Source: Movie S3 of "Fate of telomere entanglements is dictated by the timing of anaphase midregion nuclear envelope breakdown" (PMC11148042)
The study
The authors use live imaging and genetics in Schizosaccharomyces pombe lacking the telomere protein Taz1. Without Taz1, replication forks stall at telomeres, and telomeres of different chromosomes can become entangled and stretch between the chromosome masses at anaphase. The authors ask what governs the fate of these entanglements.

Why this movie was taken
It is example #3 of four films of a dividing taz1Δ cell kept at 32 °C, made to follow the NE and the entanglements together. Green: GFP-Bqt4, an inner NE protein (an extra copy; the endogenous gene is unmodified). Red: Rad11-mCherry, a subunit of RPA, which binds single-stranded DNA and marks entanglements as well as the nuclei. Single merged panel, 9 frames, apparently a projection of a z-stack. No clock is printed and the frame interval of this film is unsure (the general methods give 2 min). The white scale bar has no printed length; the paper's figures use 5 µm by default.

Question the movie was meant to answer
How do the RPA signal and the NE marker between the two nuclei change over time, and how do their timings compare?

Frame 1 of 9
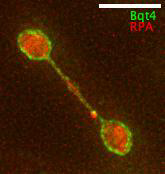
Fission yeast divides its nucleus inside an intact envelope. As the anaphase spindle (unlabelled here) elongates, the nucleus becomes a dumbbell, two daughter nuclei joined by a thin membrane bridge around the spindle. In other work, pore complexes in the middle of this bridge are dismantled late in anaphase and the envelope opens there, exposing the spindle for disassembly (reviewed in PMC11228871). Without Taz1, stalled telomeric forks can leave telomeres of different chromosomes entangled, so DNA may still span the bridge. RPA marks its single-stranded parts, and Bqt4 marks the inner nuclear membrane. The film asks whether the entanglement's fate is tied in time to that of the bridge membrane.

The cell is already in late anaphase: two separate RPA-filled nuclei, each rimmed by Bqt4, lie about 10 µm apart if the bar is 5 µm. Bqt4 runs along most of the bridge, so the envelope still appears to link the daughters, though it is faint beside one nucleus. RPA follows the same line from the far daughter to a bright focus close to that nucleus. The focus is probably an entanglement with exposed single-stranded DNA. Midway, the bridge swells around more RPA flanked by Bqt4. The RPA along the bridge and in the swelling could be nucleoplasmic RPA inside the membrane tube or a stretch of entangled DNA; one frame cannot separate these.

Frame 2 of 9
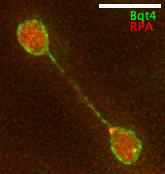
The bridge is probably starting to open at its middle while anaphase continues to pull the daughters apart. Their separation grows from about 10 to 11.5 µm if the bar is 5 µm, consistent with a still-elongating spindle. Bqt4 thins to roughly half its earlier strength at the midzone but persists on both flanking arms, and the RPA-filled swelling has gone. RPA along the bridge falls by more than half. Loss of both together fits local envelope opening that lets nucleoplasmic RPA escape, favouring the membrane-bulge reading, though thinning of the stretched bridge could also dim both. The daughters keep their RPA, so they appear sealed off from any opening.

A thin line of RPA still spans the bridge from one daughter to the other, so the link has not visibly come apart. It could be entangled single-stranded DNA, or RPA left in a narrower tube, since Bqt4 still lines much of its path. The RPA focus has moved to the base of the bridge, from about 2.6 to 1.7 µm from the centre of the nearer nucleus, while the other daughter recedes. The neck between focus and nucleus may have been absorbed, or the entanglement pulled back; neither requires that the far side was released. Midzone thinning and focus movement fall within the same interval, so their order is unresolved.

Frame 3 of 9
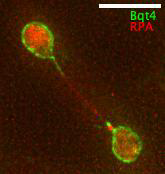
The inner nuclear membrane marker has now cleared from most of the bridge, while RPA remains there. Bqt4 is reduced to a short arm on one daughter and a capped stub on the other, leaving a gap of about 5 µm if the bar is 5 µm. The RPA thread crosses this gap with little further weakening, which free nucleoplasmic RPA would not be expected to do after opening. It is probably single-stranded DNA still stretched between the daughters. RPA in a residual tube lacking Bqt4 is the main alternative. Here Bqt4 loss precedes loss of bridge RPA.

The nearer nucleus has meanwhile lost about a sixth of its RPA, while its sister's has not fallen and its own Bqt4 rim is undiminished. RPA in the cytoplasm around the gap rises slightly. This fits a partial leak of nucleoplasm from the nucleus that carries the focus, as if its neck were not fully sealed when the bridge opened, though redistribution within the nucleus could contribute. The bright focus stays in that neck, just behind the Bqt4 cap, rather than entering the nucleus. Daughter separation has stopped growing (about 11 µm), so spindle elongation may be over. The other daughter's RPA-poor zone facing the bridge is probably nucleolus.

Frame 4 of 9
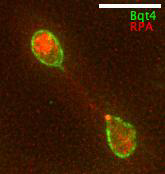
The daughters have started to draw back together: their separation falls from about 11 to 9.4 µm if the bar is 5 µm. The spindle has therefore probably disassembled and no longer pushes them apart, as expected after local envelope opening. Remaining DNA or membrane under tension could help pull them inward.

The bridge membrane is meanwhile being absorbed into the daughters. One Bqt4 arm has shortened to a small stub, and the distinct Bqt4 cap beyond the RPA focus is gone. The focus stays about 2 µm from its nucleus's centre, but the neck has merged with a teardrop-shaped nucleus and the focus now sits exposed at its apex. That taper suggests the entanglement is still held at the envelope, perhaps plugging the opening.

A faint RPA trace still crosses the roughly 5 µm Bqt4-free gap, so the entanglement is probably unresolved, although residual nucleoplasm remains possible. The teardrop nucleus holds no less RPA than before but stays about a quarter below its sister, so any leak from it was partial and has not visibly continued, but it has not been made good either.

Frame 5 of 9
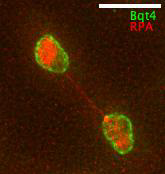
The entanglement appears to have outlasted the bridge membrane. Bqt4 has now cleared completely between the daughters, its last stub having merged into the rim of the nucleus farther from the focus. Yet a thin RPA thread, clearer than before, still runs from the focus to that nucleus. Free nucleoplasm would be expected to disperse once the bridge opened, so RPA-coated single-stranded DNA is more likely, though a residual tube lacking Bqt4 is not excluded. The clearer thread may reflect focus or projection rather than new RPA loading.

The daughters close further, from about 9.4 to 8.4 µm if the bar is 5 µm, while the thread stays nearly straight. It is therefore probably elastic or being reeled in, but whether it pulls the nuclei is unknown. The teardrop nucleus has lost its pointed apex and become blunt and slightly bilobed, though just as elongated, with the focus still at its Bqt4-lined corner; whether tension there has eased is uncertain. Its RPA begins to rise but remains about a fifth below its sister's, as would fit reimport into a largely closed nucleus.

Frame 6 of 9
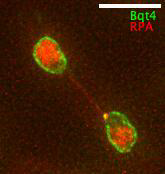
The entanglement still links the daughters, and its focus now sits just outside the main outline of the nearer nucleus. The focus has shifted outward by about a quarter of a micron while the centre of its nucleus hardly moves, so they lie about 1.8 µm apart instead of 1.6 if the bar is 5 µm. The thin RPA thread still runs evenly from it to the other daughter. This suggests the focus is held from the far side under some tension, though a shift this small could also come from the changing shape of the nucleus.

Bqt4 now overlaps the focus strongly, while the rim beside it shows a gap, and a barely detectable Bqt4 trace lies along the start of the thread. A small membrane remnant may be gathered around the entanglement, with the envelope there open or merely poor in Bqt4; projection could also create the overlap. The nucleus's RPA does not fall further, which argues against a wide opening. RPA now fills mainly the distal part of this nucleus, leaving a bridge-facing zone that is probably nucleolus, as in its sister.

Daughter separation holds near 8.5 µm, so the inward recoil has paused.

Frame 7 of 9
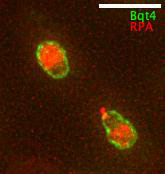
The entanglement has probably come apart, or at least lost its detectable single-stranded link. The RPA thread that crossed the gap in the last frame is gone, leaving RPA only beside the nearer nucleus. Cleavage, breakage or untangling could do this, but so could RPA leaving DNA that still connects the daughters. The loss comes two frames after Bqt4 cleared from the bridge, so the thread outlasted the bridge's inner-membrane marker.

The focus has become a stubby RPA projection about 1 µm long if the bar is 5 µm. Its base overlaps Bqt4 at the nuclear apex, while its tip lies beyond the rim without Bqt4. This may be severed DNA collapsed onto its anchored end, outside the envelope. The Bqt4 remnant I placed around the whole focus therefore now seems confined to its base.

The daughters close again, from about 8.5 to 7.8 µm, so inward movement continues without a visible thread. Both still retain RPA.

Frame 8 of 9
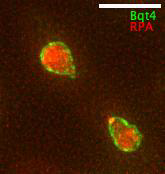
The entanglement's remnant has probably been drawn back to the nuclear envelope. The RPA-only tip that projected beyond the nearer nucleus is gone, leaving a compact focus that overlaps Bqt4 at the apex. That focus sits where the projection's base was, about 1.6 µm from the centre of the nucleus if the bar is 5 µm, so the tip either collapsed onto its anchor or lost its RPA. Bqt4 now borders the apex on both sides, consistent with the envelope sealing around the remnant, though projection cannot show closure.

The sister nucleus has meanwhile grown a Bqt4-lined beak pointing toward the focus. RPA-free DNA or unlabelled membrane could still be pulling there; microtubules pushing or deforming the nucleus could do the same. The case for complete separation is therefore weaker than I suggested last time, although no RPA thread has returned.

Daughter separation is about 8.2 µm, so inward movement has stopped or slightly reversed. Both nuclei retain RPA, but the nearer one still holds clearly less than its sister.

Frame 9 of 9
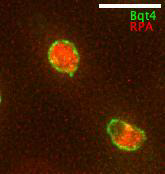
The last RPA mark of the entanglement has left the nearer nucleus's apex, and the envelope there now looks restored. Bqt4 runs around the apex without an obvious gap, enclosing only the RPA-poor, probably nucleolar zone. The single-stranded DNA has probably been processed, lost its RPA or been drawn inside. A bright RPA patch overlapping Bqt4 at this nucleus's shoulder, about 1.4 µm away if the bar is 5 µm, could be the relocated remnant, but equally ordinary nuclear RPA or rotation of the nucleus.

The sister has rounded up, its beak reduced to a small Bqt4 bud lacking clear RPA, probably leftover membrane. Separation hardly changes (about 8.1 µm), so this relaxation fits release of a local force, weakening the case for persistent RPA-free DNA without excluding it.

Overall, Bqt4 left the bridge first, the RPA thread vanished two frames after that clearance was complete, and the apical focus disappeared two frames later. That order is compatible with membrane loss allowing resolution, but does not prove it. The nucleus that carried the focus lost part of its RPA as the bridge membrane cleared and still holds about a quarter less than its sister, so the two did not come through the opening equally sealed.

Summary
Fission yeast divides its nucleus within an envelope that finally opens at the bridge between the daughters. Without Taz1, stalled telomeric forks can leave entangled DNA across that bridge. Times assume 2 min per frame, the interval printed on the companion example #1 but not on this film; lengths assume a 5 µm bar.

At 0 min (frame 1) Bqt4 lined most of the bridge, and RPA ran along it to a bright focus, probably the entanglement. As the daughters reached about 11.5 µm apart (2 min), midzone Bqt4 and bridge RPA both fell, suggesting local opening, but a thin RPA line still spanned the bridge. By 4 min that thread crossed a 5 µm Bqt4-free gap, and the nucleus nearer the focus had lost about a sixth of its RPA. By 8 min Bqt4 had cleared completely and the thread remained. Meanwhile the daughters drew back together, probably because the unlabelled spindle had disassembled.

The thread disappeared by 12 min, leaving an RPA projection on one nucleus. This shrank to an apical focus (14 min) and was gone by 16 min, with Bqt4 around the apex. Neither nucleus emptied, but the one with the focus ended with about a quarter less RPA than its sister.

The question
Bqt4 left the bridge before RPA did. It faded at the midzone in frame 2, was lost from most of the bridge in frame 3 and was absent in frame 5, with at most a trace beside the focus in frame 6. Bridge RPA fell in two steps: more than half went in frame 2, as midzone Bqt4 faded, probably nucleoplasm; the remaining thread persisted through frame 6 and was gone in frame 7, about two frames after complete Bqt4 clearance and five after the first fading. The focus at the nearer nucleus lasted until frame 8. The three companion examples likewise show an RPA thread crossing a Bqt4-free gap before it is lost.

The movie answers the order clearly, for one cell, but the timing only to within a frame of uncertain length. It answers resolution only partly: RPA loss need not mean that DNA separated, Bqt4 loss need not mean that all membrane went, and sequence does not prove cause. In other work, genetic changes that hasten midregion envelope breakdown promote resolution (PMC11228871), which this order fits.

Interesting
1. The daughters approached from 11.5 to about 8 µm while the thread stayed nearly straight (frames 4–6). The DNA may be elastic and pull, or may passively be reeled in. Recoil is clear; its cause is not, since approach continued after the thread vanished. Test: cut the thread by laser with microtubules labelled, and compare cells lacking entanglements.

2. The nucleus carrying the focus lost about a sixth of its RPA in frame 3, just as bridge Bqt4 cleared, while its sister lost none and cytoplasmic RPA near the gap rose slightly. It stayed about 15–30% below its sister, and its focus lay partly beyond the Bqt4 rim in frame 7. In example #1 the nucleus that kept the RPA remnant also lost far more RPA than its sister. The entanglement may delay sealing and allow a partial leak. The drop is measurable; its cause is a guess, given projection. Test: image an NLS reporter with Lem2 or Cmp7, quantifying single planes.

3. The focus sat beside an RPA-poor, probably nucleolar zone (frames 7 and 8). In fission yeast, rDNA lies at both ends of chromosome III (PMC6509349), so those telomeres may be involved. This is speculative, since nucleoli can normally trail. Test: label Gar2 and a chromosome III subtelomere.

